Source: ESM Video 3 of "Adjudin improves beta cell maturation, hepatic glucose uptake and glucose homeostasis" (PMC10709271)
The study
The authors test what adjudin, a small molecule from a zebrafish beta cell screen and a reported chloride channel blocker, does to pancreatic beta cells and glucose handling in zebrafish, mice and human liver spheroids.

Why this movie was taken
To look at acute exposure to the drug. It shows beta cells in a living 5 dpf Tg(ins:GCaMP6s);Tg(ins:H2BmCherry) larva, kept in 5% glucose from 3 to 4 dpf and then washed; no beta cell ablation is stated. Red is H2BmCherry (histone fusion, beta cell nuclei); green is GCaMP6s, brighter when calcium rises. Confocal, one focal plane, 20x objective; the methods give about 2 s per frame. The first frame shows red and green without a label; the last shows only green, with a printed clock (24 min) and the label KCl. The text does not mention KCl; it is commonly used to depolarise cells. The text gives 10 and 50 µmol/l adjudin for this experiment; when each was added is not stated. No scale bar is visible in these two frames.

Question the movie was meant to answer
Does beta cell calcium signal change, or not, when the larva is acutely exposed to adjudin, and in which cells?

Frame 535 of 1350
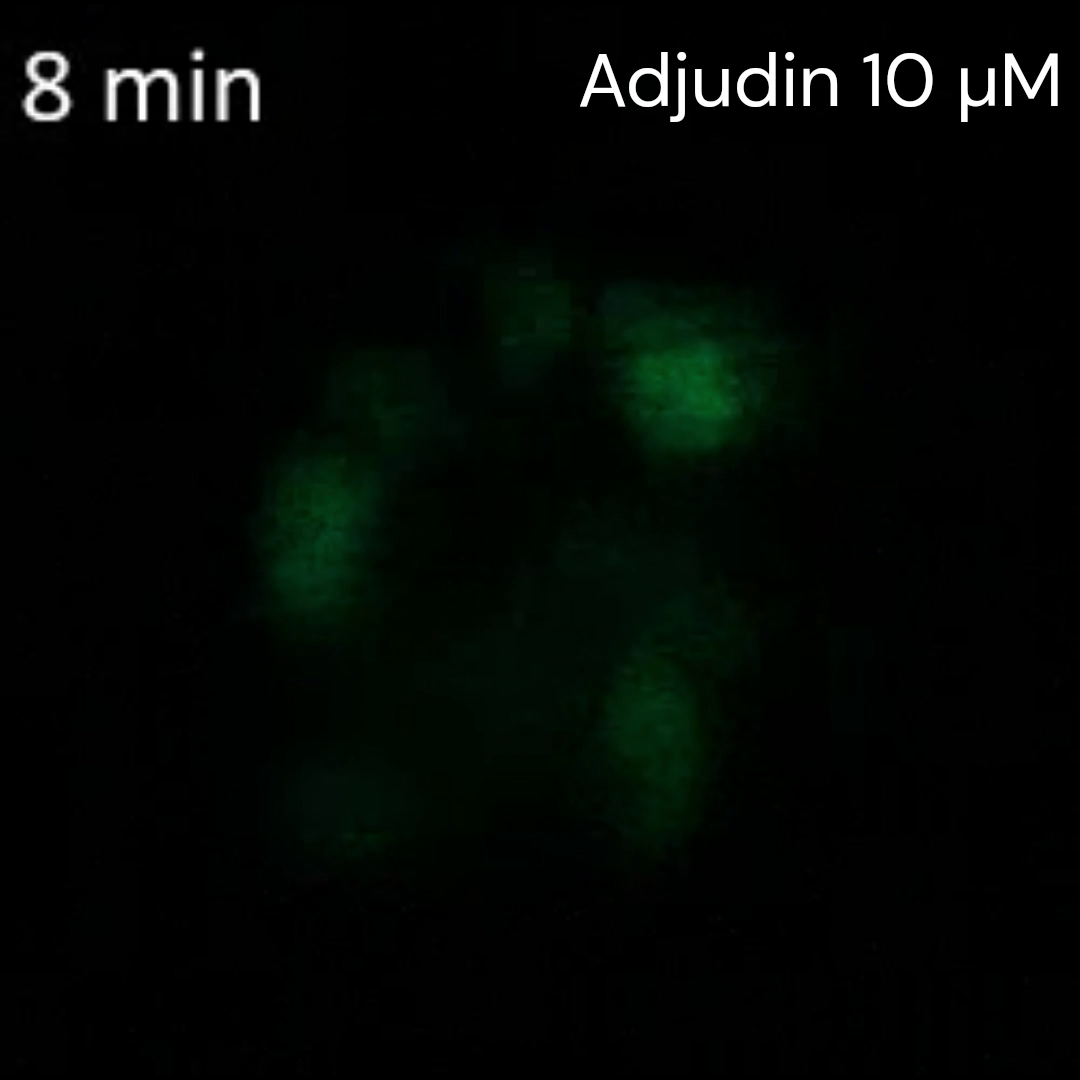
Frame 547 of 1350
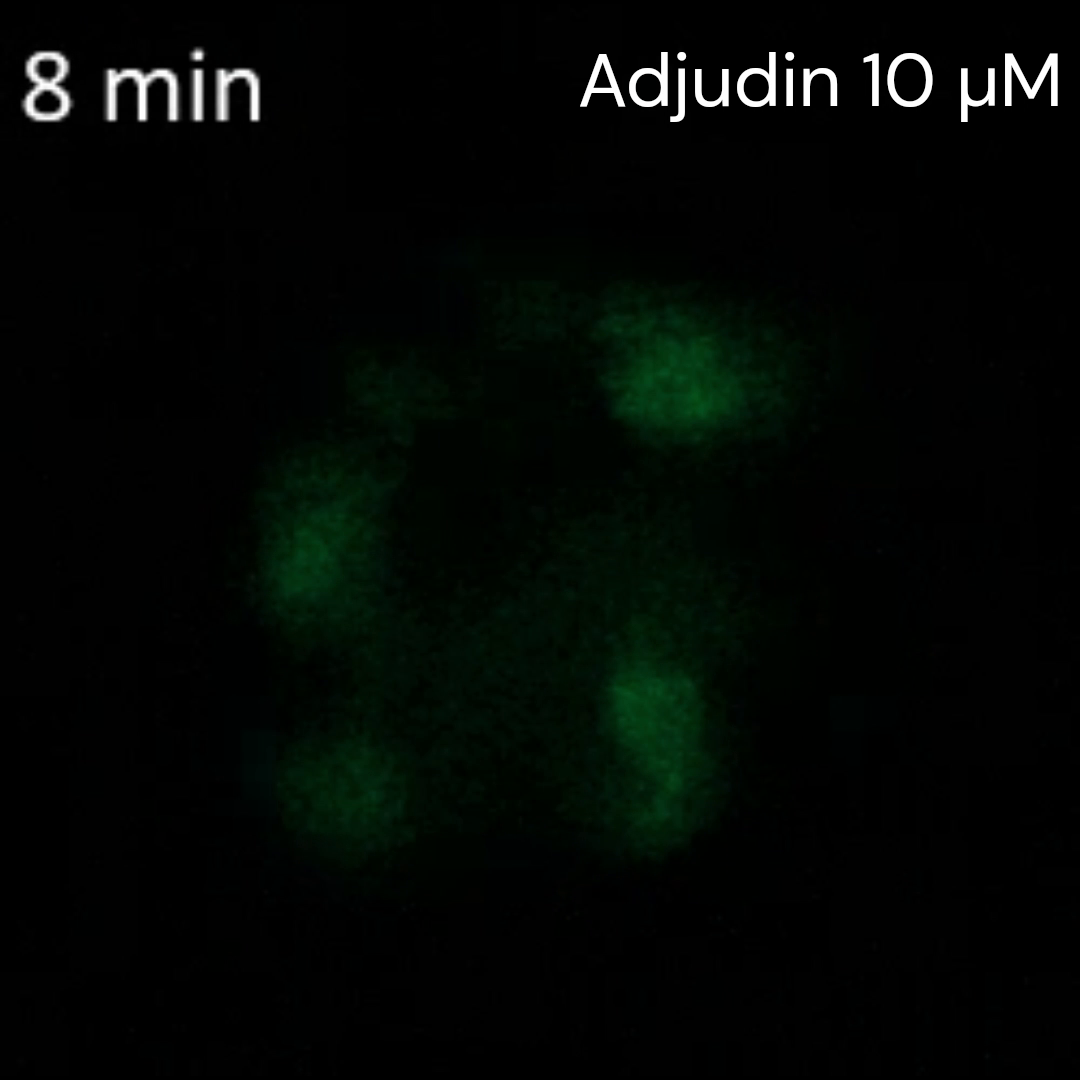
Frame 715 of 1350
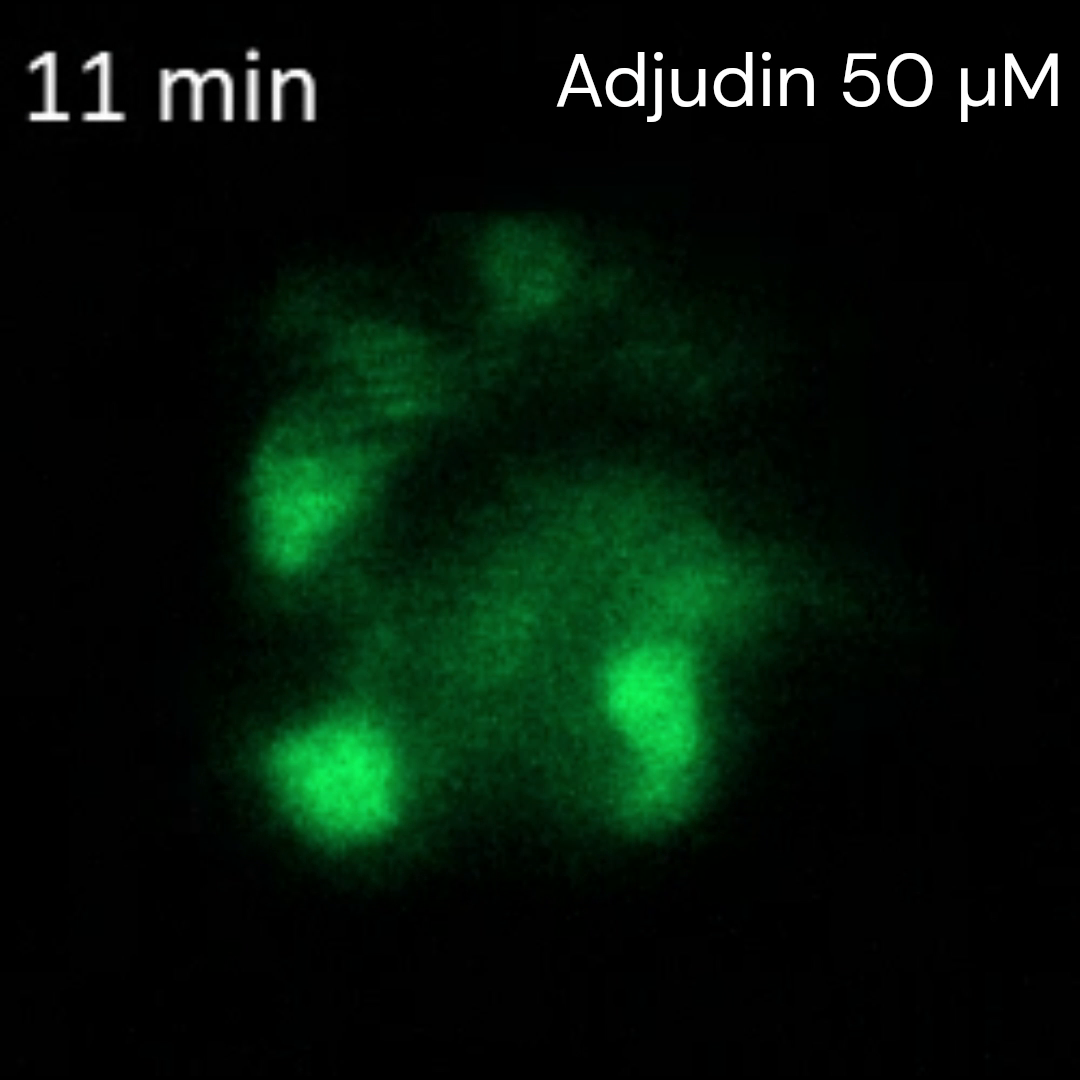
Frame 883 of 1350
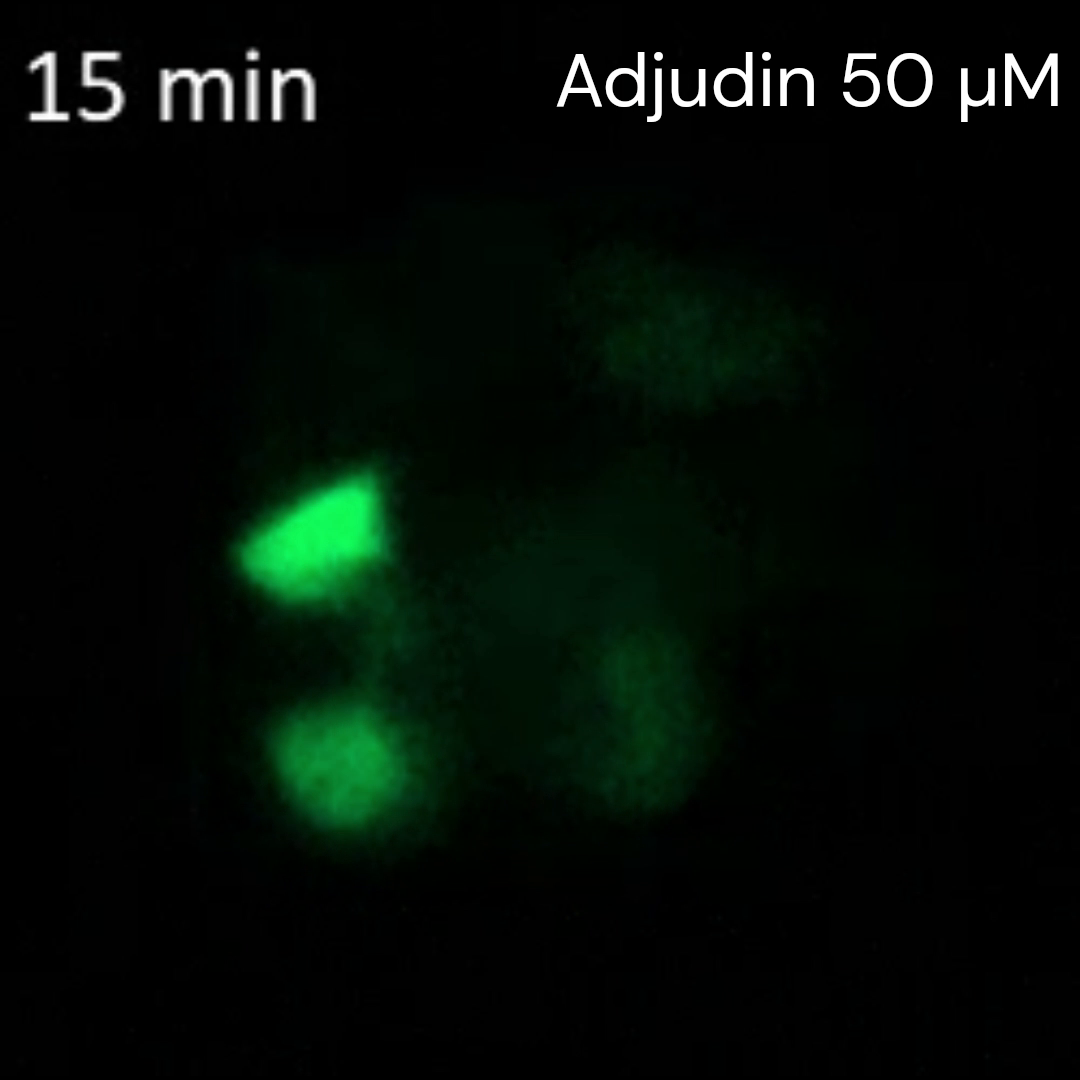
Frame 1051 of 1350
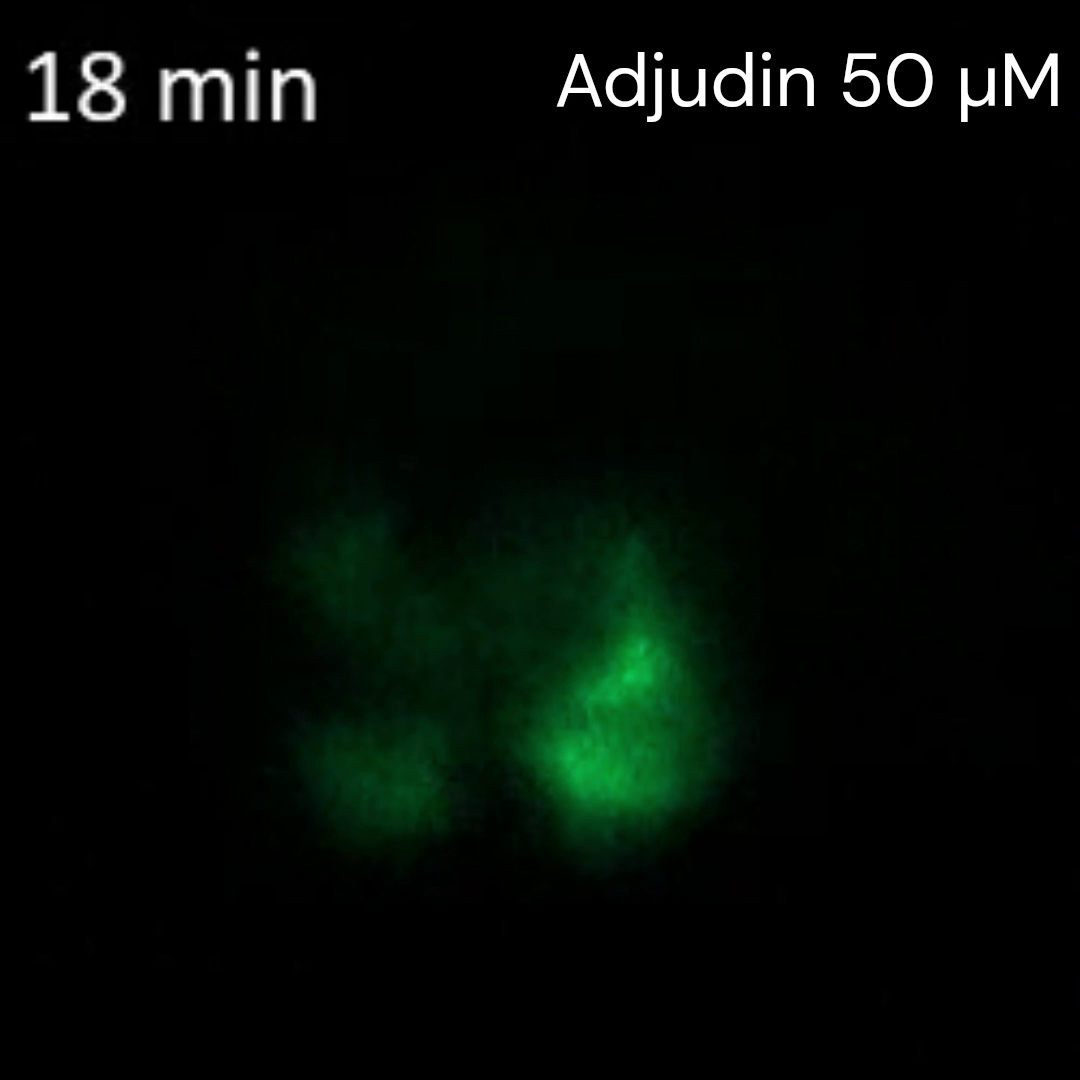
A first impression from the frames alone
Both of the largest activity periods begin before the solution named on screen. Seen: cells between the centre and the far end are already flaring at 615 under the 10 µmol/l label, and the elongated region, centre and near-side edge cell are rising at 1076-1114 under the 50 µmol/l label, before KCl is named. Inference: the islet may be in a slow recurrent mode (active periods near 5, 9-13, 16 and 18-21 min) that the additions fall into by chance. Alternatively, handling or mechanical disturbance before each addition triggers it, or the labels lag the real addition. Each reading changes what can be assigned to the dose or to KCl.

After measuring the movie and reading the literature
Calcium rises before the on-screen drug labels
In this one fish, calcium in many insulin-cell regions starts rising before the movie names the stronger drug dose or the potassium salt, but the paper's own plot of the same recording puts the stronger dose about 1.7 minutes earlier than the movie does, so for that dose the early start may be only a caption mismatch.

The tests that would settle the cause (acquisition log, mock addition, long single-dose recording) cannot be run from these files. What can be tested is whether activity precedes the captions, and whether the captions agree with the paper's plot.

Activity does precede the captions, in one larva. The islet is quiet at 8.0-8.45 min and then brightens while the caption still reads 10 µM. Six of nine regions begin between 8.52 and 9.12 min, before the 50 µM caption at 9.7; eight of nine begin at 18.36-18.96 min, before KCl at 19.4. The same rule gives 6 false alarms in 45 baseline windows. About a quarter of the 50 µM rise and half of the KCl-period rise come early. The 50 µM claim needs narrowing: only three of nine regions reach half-maximum before that caption, and none of the six cells the authors plotted is clearly up before it. Tissue or focus movement accompanies both starts.

The captions do not agree with the plot. ESM Fig. 1 is a heat map of six cells. Transcribed by eye and compared with the movie's pixels, it matches at one position only (r 0.93; shuffled controls at most 0.82; unchanged when any row is dropped). Its dashed lines fall at about 4.2 and 8.0 min on the movie clock, against captions at 3.0 and 9.7. On that timing all six early regions follow the 50 µM addition. In ESM Video 2 the figure also places the addition about 0.8 min before the caption, and in both movies the caption falls within one column of the plotted onset, as if placed where activity begins. That last step is inference. The DMSO movie could not be aligned.

Evidence against a late caption is real. The 10 µM caption is early, not late, relative to the figure; no single shift reconciles the two; and the first 10 µM response would follow the plotted line within seconds, which is fast for a bath addition. I put the late-caption reading at about 55% for 50 µM. For KCl there is no plotted line, and I cannot choose between a late caption, continuing activity under 50 µM, and disturbance. The lower-right cell brightens at 15.1-17.5 min with nothing added, but an image jump at 16.2 min weakens it.

Activity of larval beta cells without added stimulus is already published (PMC9007585), and elsewhere found rare (PMC6300091). What is left is a documentation point: latencies should not be read from these captions. The existence of a strong response in the 50 µM period is not challenged; its cause is not tested by this movie alone.

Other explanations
1. Figure lines wrong, movie labels right (about 20% for 50 µM): then 6 of 9 regions truly precede the dose. Not excluded.
2. Slow recurrent mode met by chance (10% for 50 µM; 35% for KCl). For: lower-right cell brightens ~15.1-17.5 min with no new solution named; Video 2 has a bout at 2.0-3.2 min before glucose; coupled beta cell activity in basal glucose is published (PMC9007585). Against: first 4.2 min nearly flat; no period can be measured from one larva; image jump at 16.2 min; PMC6300091 reports little or no spontaneous activity at 3-5 dpf.
3. Handling or mechanical disturbance (about 10% for 50 µM). For: image instability at 7.4-7.8 min, shape change at 8.6-9.2 min. Against: similar instability at 2.0-2.5 min led to no rise. Not separable from drug arrival.
4. Focal-plane shift alone (about 5% for 50 µM). For: new outlines appear at 8.6-9.2 min and no red channel exists to correct it. Against: the later rise is many-fold and sustained (lower-left ~15 to 220 grey levels).

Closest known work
Nearest: PMC10709271 (source, opened). Same recording; its ESM Fig. 1 plots different addition times. New here is only the measured disagreement between captions and plot.
PMC9007585 (opened in part): GCaMP6s in zebrafish islets at ~4 dpf, beta cell activity and coupling in basal glucose; no adjudin.
PMC6300091 (opened in part): 3-5 dpf beta cell GCaMP6s; rare spontaneous activity, L-glucose injection control without response, 30 mM KCl ex vivo; no adjudin.
A search for adjudin with beta cell calcium gave only the source as relevant.

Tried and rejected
Stretched or compressed time (0.5-1.9x) fits ESM Fig. 1 worse than 1:1 (at most 0.85 v 0.93). Reading 2 s as the cycle time: rejected, since figure columns and movie clock both give ~7.2 s. Motion as an addition marker: inconclusive, because calcium changes move the centroids and instability also occurs without additions. DMSO Fig. 1k v ESM Video 1: failed, no unique lag (0.67 v 0.63 at a distant lag), so no timing is claimed there. Row-to-cell matching: rows 1, 2, 3, 5 and 6 match regions H, A, B, G, C (r 0.88-0.95), but row 4 is unassigned (best 0.77), and the centre-top, arm, mid and top-right regions match best at 0.76, 0.82, 0.85 and 0.03, so whether any of them was plotted is uncertain. The noise test of the lag searched lags 10-39 only.

